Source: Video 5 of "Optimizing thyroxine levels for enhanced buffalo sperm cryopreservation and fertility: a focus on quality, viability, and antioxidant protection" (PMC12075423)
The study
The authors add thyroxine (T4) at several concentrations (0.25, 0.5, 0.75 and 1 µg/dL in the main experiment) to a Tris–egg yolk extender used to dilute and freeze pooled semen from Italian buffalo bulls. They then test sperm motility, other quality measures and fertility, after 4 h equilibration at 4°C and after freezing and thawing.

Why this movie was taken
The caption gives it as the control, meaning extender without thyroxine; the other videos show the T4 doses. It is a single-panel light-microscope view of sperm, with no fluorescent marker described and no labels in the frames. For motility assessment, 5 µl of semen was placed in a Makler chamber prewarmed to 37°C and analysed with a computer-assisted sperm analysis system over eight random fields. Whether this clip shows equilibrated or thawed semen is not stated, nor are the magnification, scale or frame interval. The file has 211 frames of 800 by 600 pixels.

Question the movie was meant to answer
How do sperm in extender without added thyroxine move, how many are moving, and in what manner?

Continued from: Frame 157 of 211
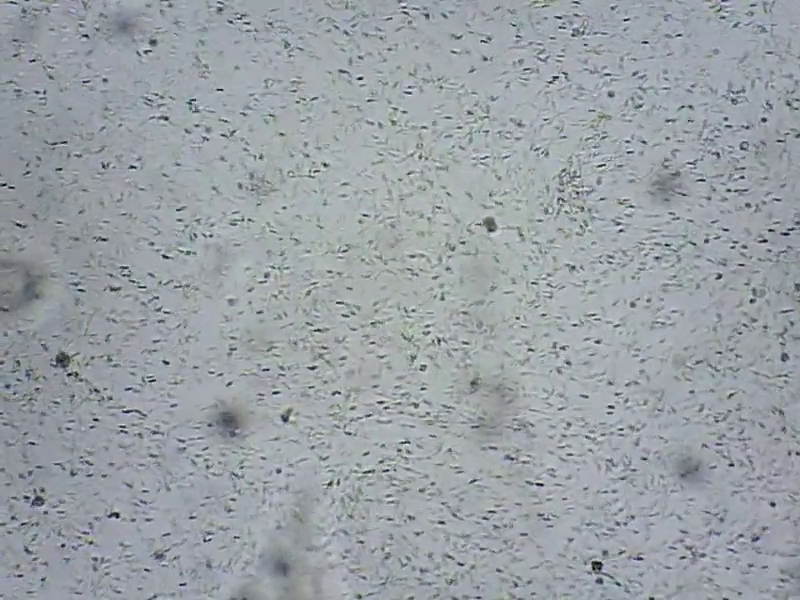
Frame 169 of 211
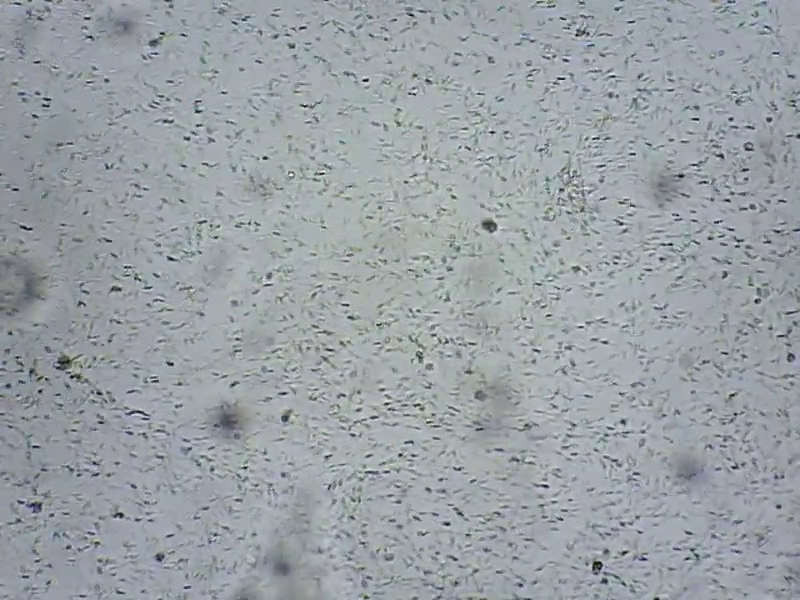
The untreated population is a mixture of a few active swimmers and very many cells that make no headway. The circling sperm is visible again along the underside of its loop, this time moving upstream, and another head elsewhere swims downstream well ahead of the drift. Only these few show propulsion, and thus usable ATP, directly. Slender heads around them keep their arrangement and move about two-thirds of a head length with the free particles. They could be immotile, or beating without advancing, so they cannot be counted as dead.

The chain beside the clump has not come clearly further apart. Its near portion is beaded but darker again, its far segment is a distinct curved rod, and the gap between them has not obviously widened. Tilting or focus probably contributed to the earlier fading, and adhesion or an unseen strand may still hold the pieces.

The shared alignment and radial patch persist. Motile and progressive fractions remain unmeasured.

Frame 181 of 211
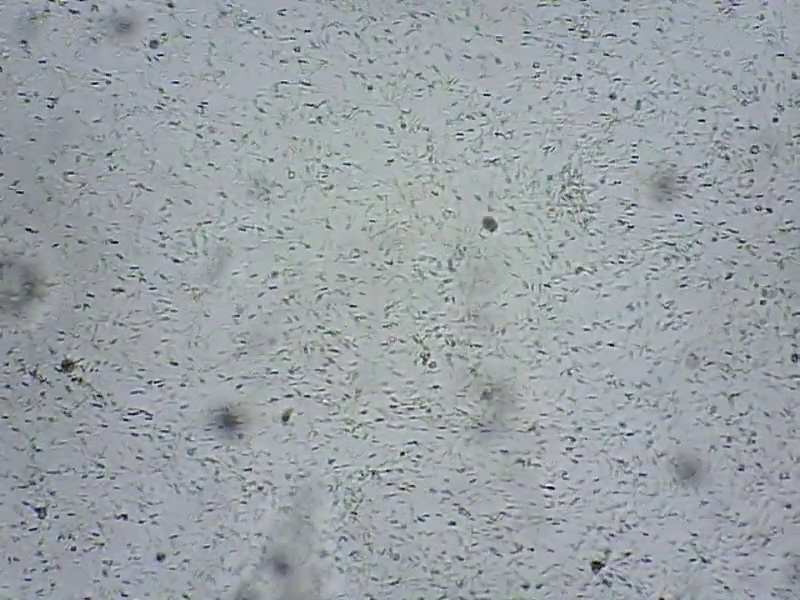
Nearly all of this untreated population is being carried by the fluid rather than swimming through it. Dark heads keep the same neighbours and shift about two-thirds of a head length, like the ring-shaped particle drifting beside them. Progressive swimmers should leave such a group. These cells may be immotile through lost ATP supply or damaged axonemes or membranes, or may beat without advancing; the tails do not show which. Paler heads between them flicker more, but changing focus and compression can cause that.

The circling sperm is an exception: it climbs the upstream side of its loop across the flow, about a quarter of a head length per frame, so it is still motile after more than three turns. This last turn looks slightly slower than the earlier ones, though one cell cannot show a trend.

The radial patch stays put and the common orientation persists, consistent with local attachment and with flow aligning passive cells. The motile and progressive fractions remain unmeasured.

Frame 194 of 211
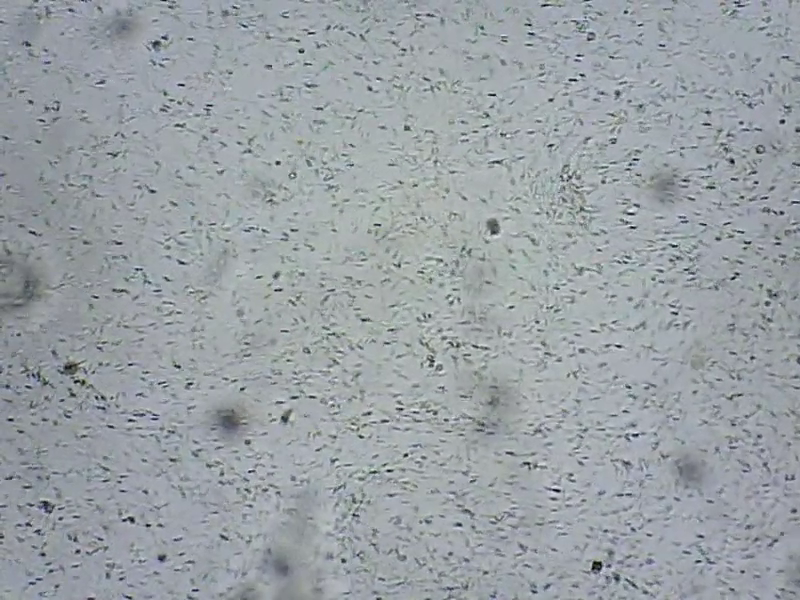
The untreated sperm still form a mixture dominated by cells that advance no faster than the fluid. Most heads, dark and pale, keep their neighbours and creep about two-thirds of a head length in the usual drift direction. They could be immotile sperm, sperm beating without headway, or, in some cases, debris. The circling cell finishes its climb and reaches the upper part of its loop, and near the end two other heads, one entering at the upstream edge and one near the centre, run downstream faster than their neighbours. Moving with the flow but well ahead of it still requires flagellar propulsion.

The radial patch holds position while free particles pass, as expected if it is attached. The central particle creeps a short way with the drift, so it is slowed rather than fixed, perhaps by a nearby surface.

The shared alignment persists while the drift itself is a little slower than at the start. Motile and progressive fractions remain unmeasured.

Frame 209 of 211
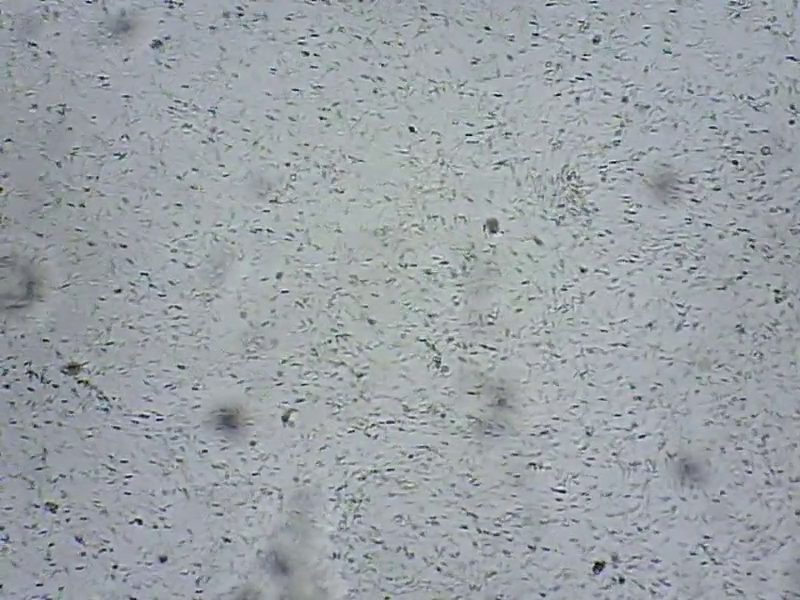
The untreated sperm finish much as they began, with nearly all of them riding the fluid. Heads and the ring-shaped particle creep the same way by under a head length, and neighbours stay together, so their travel needs no ATP. The downstream-running heads near the centre and the upstream edge can be followed only into the first few frames. The circling sperm can no longer be identified with confidence; it may have changed depth, stopped, or merged with its neighbours.

The radial patch holds its place, favouring local attachment, and most heads still lie near the drift axis, as an ongoing flow could maintain for passive cells. The flow has weakened by roughly a fifth since the start, so slower travel at this stage is not a sign of failing sperm. So few swimmers were visible that a gain or loss of activity cannot be judged. The baseline is qualitative: rare visible swimming against a passively drifting majority, leaving motile and progressive fractions to the computer-assisted analysis.

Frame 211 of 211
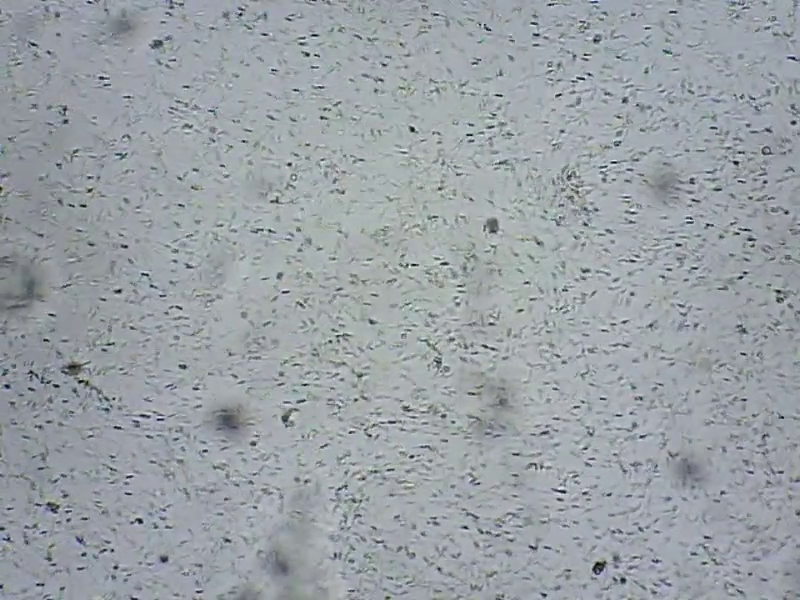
The untreated sperm show no new behaviour across these last two frame steps. Their heads keep the same neighbours and move by only about a tenth of a head length, which the common drift explains. Over so short an interval, immotile cells, cells beating without headway and slow swimmers would all look alike, so this stillness does not show a loss of ATP or flagellar function.

The case for swimming rests on the few cells followed earlier that moved against, across or well ahead of the flow, above all the one that circled repeatedly. Slow rearrangement of the rest over longer stretches does not add to it, because sperm at different depths drift at different rates.

The beaded chain stays beside its clump and the radial patch holds its place, still consistent with local attachment. The clip ends as a qualitative control: little visible progressive movement, and motile and progressive fractions unmeasured.

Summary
Bovid sperm swim when dynein motors use ATP from mitochondria and glycolysis to bend the flagellum. Here, buffalo sperm in extender without thyroxine form a dense, mostly dispersed population, and nearly all of it is carried by a weak, uneven flow. Heads keep their neighbours and move together at about one head length every 16 to 20 frames, as round particles do. Among heads that could be followed, about 97 in 100 stayed with this drift in each interval. The flow weakens by roughly a fifth from start to end.

A few cells clearly swim. Some head upstream around frames 29–41, and others run downstream or across at several times the drift speed. One sperm below the dense patch circles from about frame 40 to about 187, at roughly 45 to 50 frames per turn on a path some five head lengths across.

Most heads lie near the drift axis throughout. A dense radial patch creeps little more than a head length while surrounding sperm drift about twelve, which suggests attachment. An oblique chain beside one clump is drawn out downstream, continuous by about frame 110 and patchier from about 151.

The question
The movie answers this partly. Without added thyroxine, a few sperm visibly swim, straight or in circles, at about a quarter to half a head length per frame. The great majority show no headway beyond the flow. That majority may be immotile or beating in place: tails are unresolved, and carriage by fluid cannot separate these.

The motile fraction cannot be given. The visible swimmers are a minimum, because faint, fast heads may be lost to blur and compression, and crowding hides paths. Without scale, frame interval or treatment stage, speeds cannot be converted and endurance cannot be judged. The swimmers are too few to show a rise or fall in activity. This is a qualitative reference only and shows nothing about the effect of thyroxine.

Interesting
First, one sperm swims in repeated circles, clearest at frames 85–103 and 122–144. In bovine sperm, an asymmetric beat without rolling gives circular paths (PMC8387022). I am confident of the circling, less so of its cause. High-speed imaging of tail and head roll would test it, and would show whether circling is common after chilling.

Second, most heads lie along the drift axis although most are passively carried. Flow could align them; the few upstream swimmers also fit rheotaxis, known in bull sperm (PMC4031982). Comparing live and killed sperm with flow on and off, at a magnification that shows head direction, would separate these.

Third, the radial patch resists the flow, and the chain seems anchored at its clump while its far rod is carried downstream. Sperm may adhere to each other, yolk or glass. Persistence is clear; composition is uncertain. Membrane and acrosome stains and a yolk-free extender would test this.

